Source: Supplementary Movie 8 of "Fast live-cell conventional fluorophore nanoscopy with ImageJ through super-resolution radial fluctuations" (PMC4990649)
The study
The authors present SRRF, an analysis that computes one image from a sequence of ordinary microscope frames using local gradient convergence (radiality) and its fluctuations over time. They test it on simulated data, fixed cells and living cells.

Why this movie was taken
It is one of a set comparing the actin cortex of living Jurkat T cells on coverslips coated with anti-CD28, anti-CD3 or both; here the coating is anti-CD3 plus anti-CD28, used to stimulate formation of an immunological synapse. The cell transiently expresses LifeAct-GFP, which labels actin. Left panel: TIRF, which shows fluorescence close to the coverslip, each frame being the average of 100 raw frames. Right panel: SRRF rendering computed from the same 100 frames. Raw images were taken at 100 per second, so each movie frame covers 1 s; the printed clock runs from 0 to 50 s. Intensity was normalised for display, so brightness should be compared between frames with caution. Scale bar 5 µm.

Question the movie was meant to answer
How does the actin cortex move, if at all, in a T cell on this coating, and how does what can be followed differ between the TIRF and SRRF panels?

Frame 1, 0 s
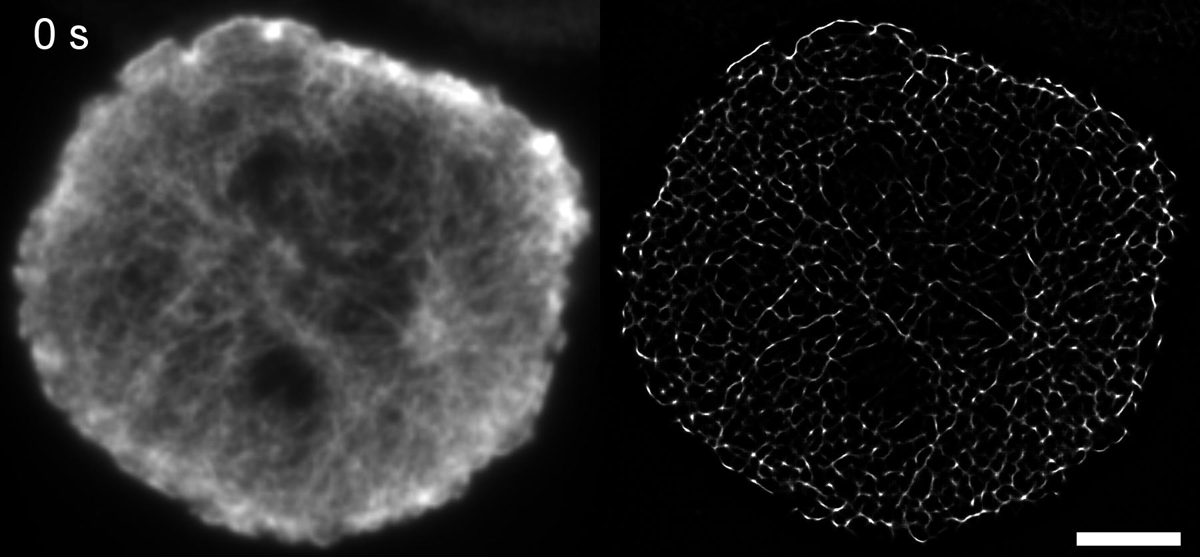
This Jurkat T cell has already spread into a broad, roughly circular contact well over 20 µm across, much as a T cell flattens against an antigen-presenting cell. The anti-CD3 on the glass engages the T-cell receptor complex and anti-CD28 engages the co-stimulatory receptor. In T cells generally, these signals drive Arp2/3 and formins to build actin at the edge, while polymerisation against the membrane and myosin II contraction push and pull the network inward. That retrograde flow helps carry receptor microclusters toward the centre, and the movie asks whether this cortex flows and which structures can be followed.

LifeAct-GFP is strongest in an uneven, scalloped rim, consistent with a dense lamellipodial actin band. Inside it lies a finer meshwork, crossed by longer bundles and interrupted by several actin-poor patches near the middle. These could be partial central clearing, as in a maturing synapse, or places where the membrane lifts out of the TIRF field. Clearing is incomplete, since bundles run between the patches.

SRRF resolves the hazy cortex into thin, linked strands, though in so dense a network some apparent junctions and gaps may come from the reconstruction. One frame cannot show whether the edge is advancing or the actin is flowing.

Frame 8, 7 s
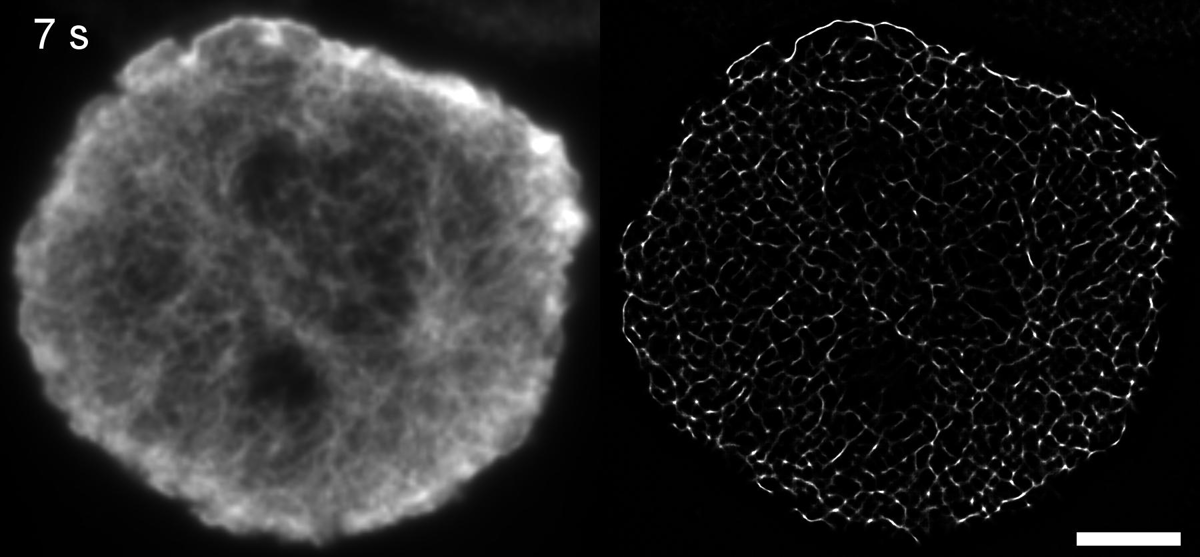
The T cell is drawing its cortex slowly inward inside a contact that has stopped spreading. The outline barely moves over 7 s, while in the band about 2–6 µm behind the edge the actin pattern drifts toward the cell centre at roughly 7–10 nm/s at most places around the cell. That is only about 0.06 µm in this interval, so rewiring dominates what the eye sees: the long bundles crossing the middle lose definition, the dense actin cluster beside the large actin-poor region loosens, and a strand along that region's border becomes clearer. Filament turnover, myosin-driven sliding or small changes in membrane height could each do this; the movie does not separate them.

A steady edge over an inward-moving network implies that polymerisation there replaces actin about as fast as it leaves. The balance is not equal everywhere: the bright focus on the crest of one edge lobe fades by about a tenth relative to the whole cell, while other rim foci hold. The largest actin-poor patches persist, so they are not momentary gaps in the mesh.

SRRF traces the border strand and parts of the rim sharply, but its finest links change between seconds and are hard to follow one by one.

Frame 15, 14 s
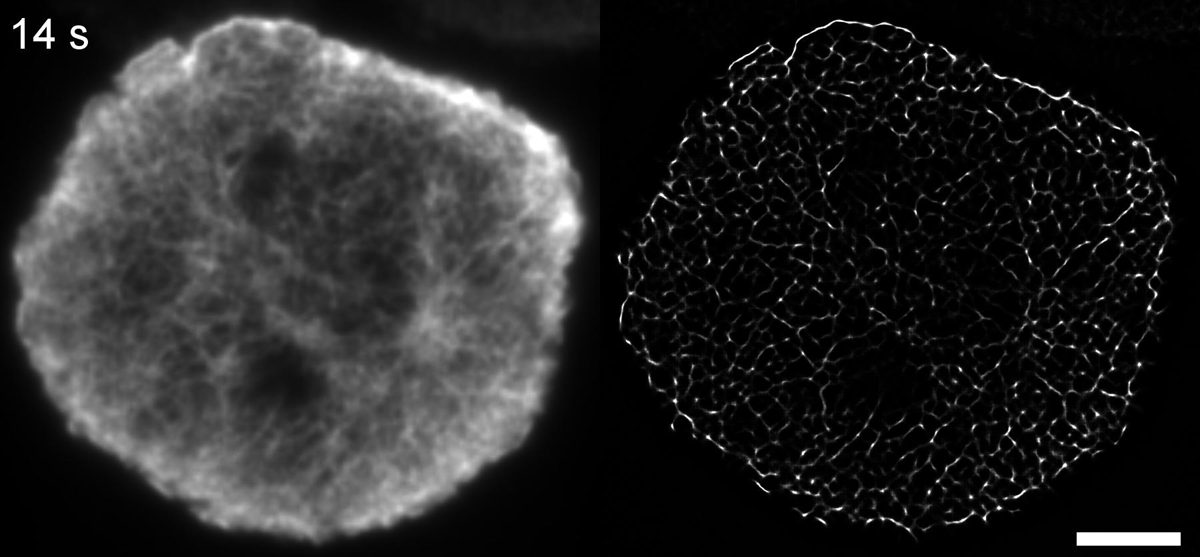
The T cell keeps its overall footprint while actin is redistributed within both the cortex and the rim. Along the border of the large actin-poor region, the strand that had sharpened by 7 s gradually breaks into a patchier line. Just beyond its end, the dense cluster no longer looks as if it is simply loosening: by 13–14 s, oblique strands converge on it from the rim side, giving an aster-like focus. Myosin II could be gathering filaments there, or Arp2/3 or formin nucleation could be building them outward; LifeAct alone cannot tell these apart.

Two of the brightest rim foci, on the crest of the edge lobe and on the flank beside it, fade by about a tenth relative to the whole cell, while the others hold and the cleft next to the lobe brightens. Edge actin is therefore being adjusted locally; it may be disassembling or spreading along the edge.

The main central gaps persist, and the slow inward drift continues at about 7–8 nm/s, far too slow to have assembled the aster by transport from the rim in this interval. TIRF follows the cluster and foci best, while SRRF draws out the converging strands and a more continuous edge.

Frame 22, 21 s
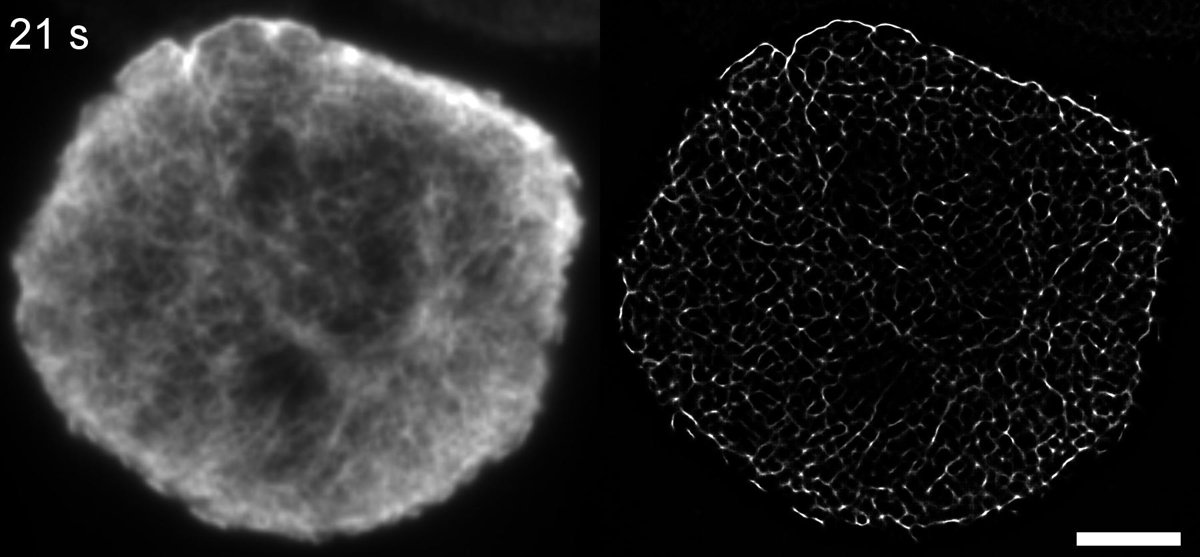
The T cell keeps its contact area fixed while actin keeps changing inside it, and the aster-like pattern proves short-lived. It is distinct until about 16 s, then its strands lose their common centre, leaving mostly oblique, roughly parallel strands by 20–21 s, although the actin density there falls only slightly. Loss of crosslinking or sliding along the strands would fit that better than wholesale disassembly, so it was probably a transient node rather than a stable organising centre.

The actin-poor regions also differ in stability. The small one nearest the rim gradually fills with fine mesh, and the upper gap loses its smooth curved border. New polymerisation or membrane settling toward the glass would both look like this. The larger lower gap persists.

The cleft between two edge lobes brightens, and a strand extends inward from it that is clear from about 19 s in SRRF, perhaps a bundle anchored at the fold. SRRF follows such strands better, while TIRF shows the filling gap more reliably. Behind the edge the network still drifts centripetally at about 6–10 nm/s, which is too slow to fill the gap by transport alone in this time.

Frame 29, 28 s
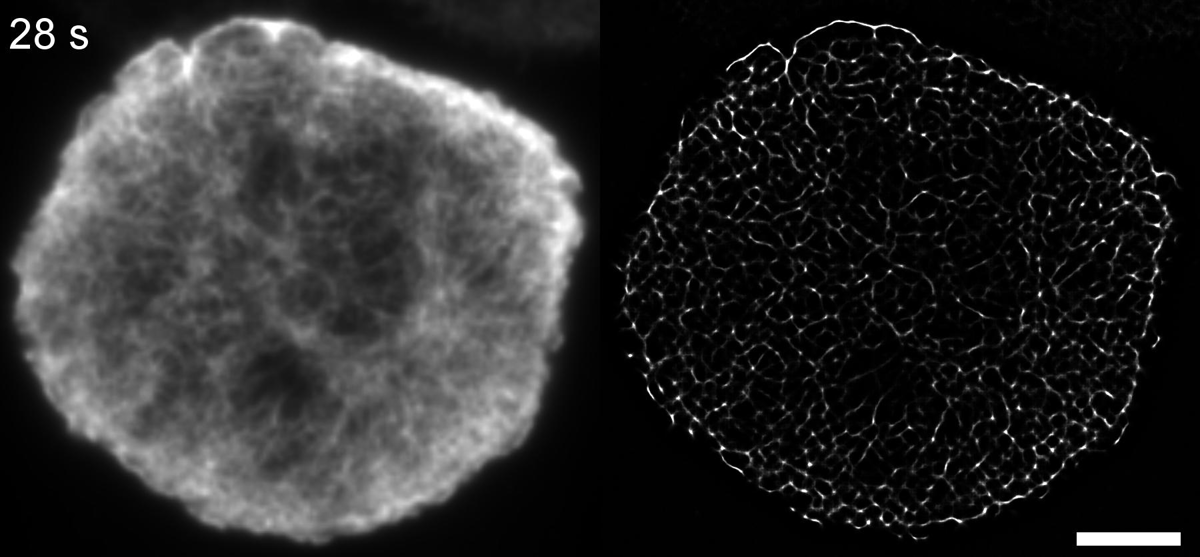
The T cell keeps rewiring its interior cortex while its footprint stays fixed, and the actin-poor regions are proving to be sparsely bridged rather than empty. Between the upper and lower gaps, a rounded loop of actin becomes distinct from about 23 s, around a darker spot that was already there, and is still present at 28 s, with part of its wall picked out by SRRF as a curved strand. The diagonal bundle near it is clearest around 22–23 s, then breaks into shorter pieces. Severing, loss of crosslinks or recruitment of its filaments into the surrounding mesh could explain this.

On the rim-facing side of the upper gap, mesh brightens from about 24 s. The network between there and the edge is moving inward, but at about 6–8 nm/s it covers only some 0.05 µm in 7 s, so local assembly or closer membrane contact is a likelier cause than delivery of actin from the rim.

The cleft stays bright in TIRF, but SRRF shows its inward strand becoming less continuous, so the fold outlasts the bundle I proposed was anchored there.

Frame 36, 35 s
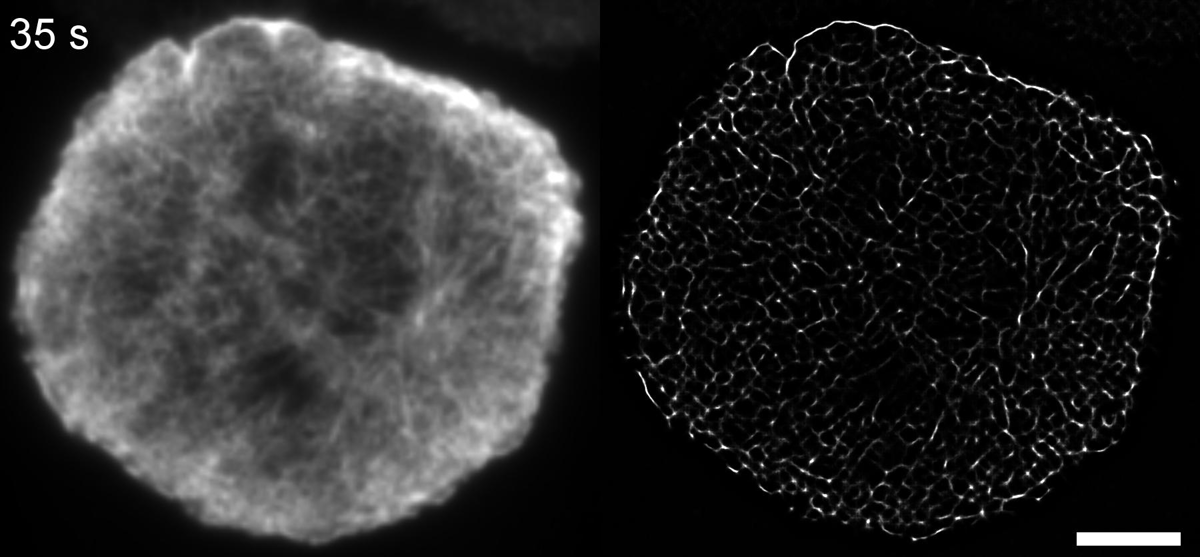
The T cell is gathering cortical actin into oblique bundles between the rim and the border of the large actin-poor region, while its footprint stays fixed. Short, blurred strands there become longer and better aligned from about 32 s, and by 34–35 s several run almost parallel and converge on that border. This is where the earlier aster lost its form, so actin gathers there repeatedly. Myosin II pulling filaments into line, crosslinking or formin-driven elongation could each produce such bundles.

The brightest point on the main bundle switches inward, but nothing travels that far: two foci about 1.5 µm apart along it are both present by 30–31 s, and the inner one overtakes the outer by 34 s while each stays in place. Local accumulation at the inner end therefore fits better than sliding. The surrounding cortex does move inward, but at only about 7–9 nm/s.

The loop between the central gaps changes form after about 30 s: its thin round wall merges into the mesh, but the dark pore inside, about 2 µm across, stays enclosed. The lower gap also persists. SRRF separates the new bundles clearly; TIRF better shows the two foci and the pore.

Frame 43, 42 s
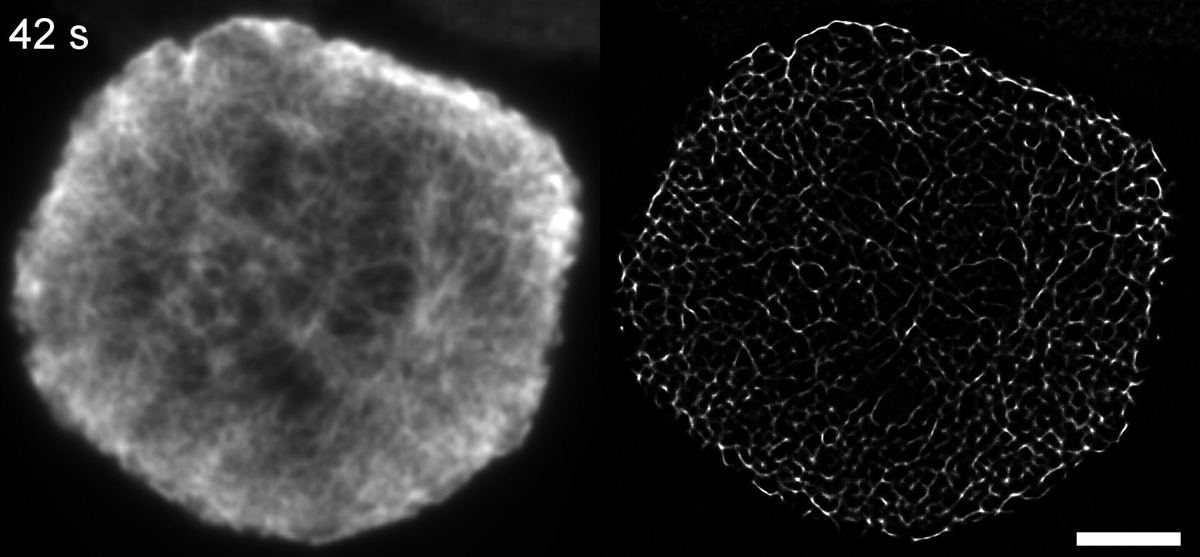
The T cell is reorganising part of its central cortex into looped mesh while its contact area stays fixed. In the interior between the rim and the central gaps, one small actin loop is already faintly visible at 35 s, and a second, about 1 µm across, becomes distinct beside it by 40 s. SRRF outlines a nearly closed ring there at 42 s. Neighbouring filaments could be curving and crosslinking around a pore, or Arp2/3 could be building actin around a small raised or endocytic patch of membrane; LifeAct alone cannot decide.

Curved strands also span the lower part of the large actin-poor region by 40–42 s and begin to enclose an oval pore, supporting the idea that these gaps are sparsely bridged. The lower gap and the older pore between the gaps persist.

The oblique bundles beside the large region remain, outlasting the aster pattern, and their bright inner end stays in place. That end lies near the inner limit of the moving cortex: nearer the edge the network still drifts centripetally at about 7–10 nm/s, so the bundle may be held at the border or continuously rebuilt there. Here TIRF confirms the loops, while SRRF traces their walls.

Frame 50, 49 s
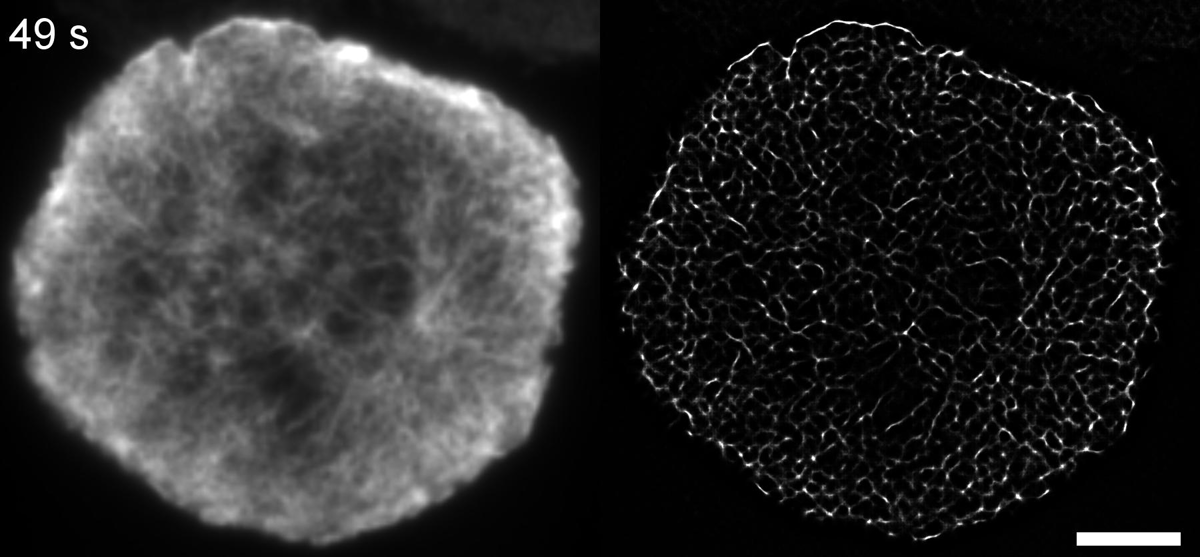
The T cell keeps redistributing actin along a stationary edge while its central mesh opens and closes locally. One rim focus, beside the oblique bundles, dims while another, further round toward the cleft, regains prominence from about 46 s. Because these changes are opposite within one cell, display normalisation alone cannot explain them; local shifts in Arp2/3- or formin-driven assembly, or in membrane contact, could.

The curved strands spanning the large actin-poor region are also rearranged. By 47 s a straighter diagonal strand passes between its two dark parts, and by 49 s the larger part is a rounder pore about 2 µm across. The small SRRF ring opens into an arc from about 44 s and looks much the same in the following seconds, so it was probably a temporary arrangement of filaments.

The oblique bundle stays near the same border with its inner end in place, while the cortex between it and the edge keeps drifting inward at about 8–9 nm/s. Local turnover is thus superimposed on a slow centripetal flow. TIRF follows the rim foci and pores better; SRRF separates the bundle and the fine strands crossing the lower gap.

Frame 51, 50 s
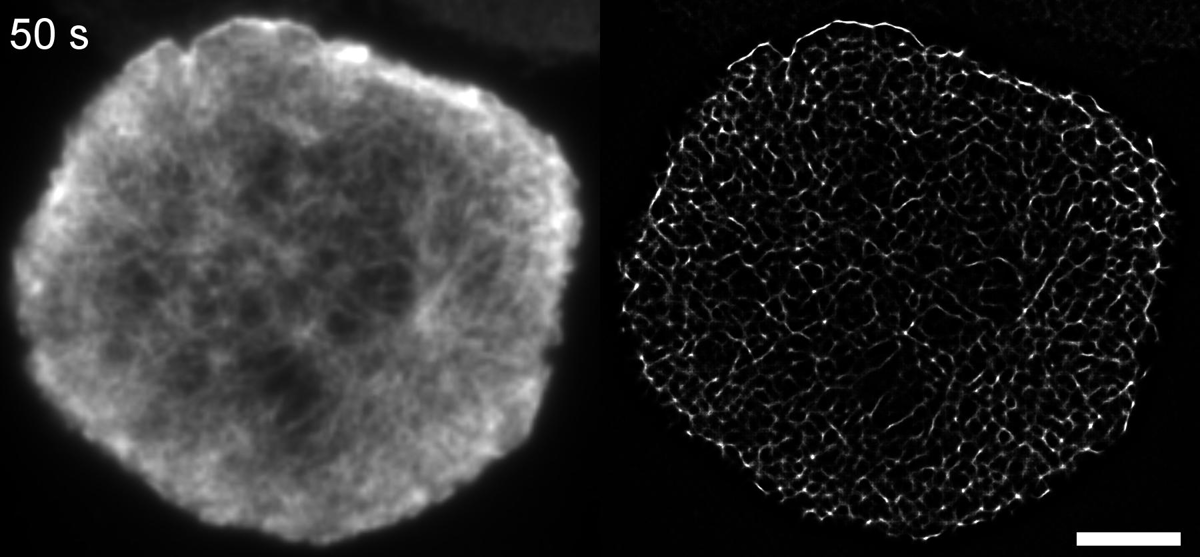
The T cell's cortex barely changes in this last second. The edge, the paired rim foci, the roughly 2 µm pore and the oblique bundle ending beside it all stay in place, so these larger actin assemblies outlast a single 1 s average. In the mesh between the rim and the central gaps, one short diagonal strand softens and a small pore looks slightly darker, but both changes are close to frame-to-frame flicker.

SRRF redraws many fine links over the same second while TIRF hardly differs, so some of that change is probably reconstruction noise rather than filament turnover. The small ring remains an arc, so its opening was more than a one-frame flicker.

Across 50 s, the cell holds a steady contact while bundles, loops and rim foci form and reshape over several seconds to tens of seconds. Beneath that, the network flows slowly inward: about 12 nm/s at 1.5–3 µm behind the edge, falling to about 5 nm/s at 5–7 µm and to almost nothing nearer the centre. At these speeds a strand moves only about half a micrometre in the whole movie, so rearrangement is easier to see than flow. A fixed edge over this flow implies that assembly there roughly matches what leaves.

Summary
This Jurkat T cell is already spread on anti-CD3/anti-CD28, in a contact about 26 µm across whose area changes by about 1% or less over 50 s. LifeAct-GFP shows a dense rim surrounding a mesh with sparsely bridged, actin-poor regions.

Under that fixed outline the cortex flows slowly toward the centre, at about 12 nm/s 1.5–3 µm behind the edge, 8 nm/s at 3–5 µm, 5 nm/s at 5–7 µm and almost zero further in. The drift is present all around the cell and throughout the movie. A steady edge over such flow implies that assembly there roughly matches loss.

Superimposed on it, actin assemblies come and go. An aster-like pattern was distinct at 14–16 s and had lost its centre by 21 s. A loop became distinct between the central gaps at 23–28 s; its thin wall then merged into the mesh, but the pore inside persisted. Oblique bundles aligned beside the large actin-poor region from 32 s, and one is still there at 50 s. Small loops formed in the central mesh by 40–42 s, and rim foci dimmed and brightened separately. The lower gap persisted but became streaked with fine strands.

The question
The cortex moves inward, slowly, while being continually rewired. The flow is easy to miss because a strand travels only about half a micrometre in 50 s and the pattern itself changes substantially within 10–20 s. In Jurkat synapses on anti-CD3, actin filament half-life is about 6.5 s and flow is about 58 nm/s in the lamellipod and 36 nm/s in the lamella (PMC4956410); this cell is slower, though immobile features make image correlation read low. Measured the same way, the companion anti-CD3 cell flows inward at about 20–24 nm/s at 1.5–3 µm, whereas the anti-CD28 cell shows almost no directed flow beyond 1.5 µm from its edge. With one cell per coating, that ranking is only suggestive.

Both panels show the flow between about 2 and 6 µm from the edge. Within 0.5–1.5 µm of the edge, SRRF gives an inward drift of about 9 nm/s nearly everywhere, while TIRF gives none, probably because the stationary bright rim swamps the moving detail. TIRF best follows rim foci, gaps and pores. SRRF separates the edge line, the oblique bundles (35–50 s) and strands crossing the lower gap (28–50 s). Its finest links change even between 49 and 50 s, so they carry the collective drift but cannot be trusted one by one as filaments.

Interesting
Flow stops about 7 µm inside the edge, near where the actin-poor centre begins. In other Jurkat cells flow also falls to near zero at the border of the actin-depleted zone (PMC4956410). I am confident of the profile here and unsure whether myosin II or polymerisation drives it. Photoactivating actin in small patches, with and without inhibitors of myosin II, Arp2/3 or formins, would test it.

Actin strands gather repeatedly beside the large actin-poor region, as an aster at 14 s and as oblique bundles from 32 s. The bundle's brightest point switched between two fixed foci 1.5 µm apart, so actin probably accumulated locally rather than being carried there. I am fairly sure of the recurrence and unsure of the cause. Imaging tagged myosin light chain with actin would help.

Rim foci change independently: one dims while another, toward the cleft, brightens from 46 s to 50 s. This suggests locally controlled edge assembly. I am confident of the opposite changes, less so of assembly as the cause. Imaging Arp2/3 or WAVE beside a membrane marker, with photobleaching of rim actin, would test it.

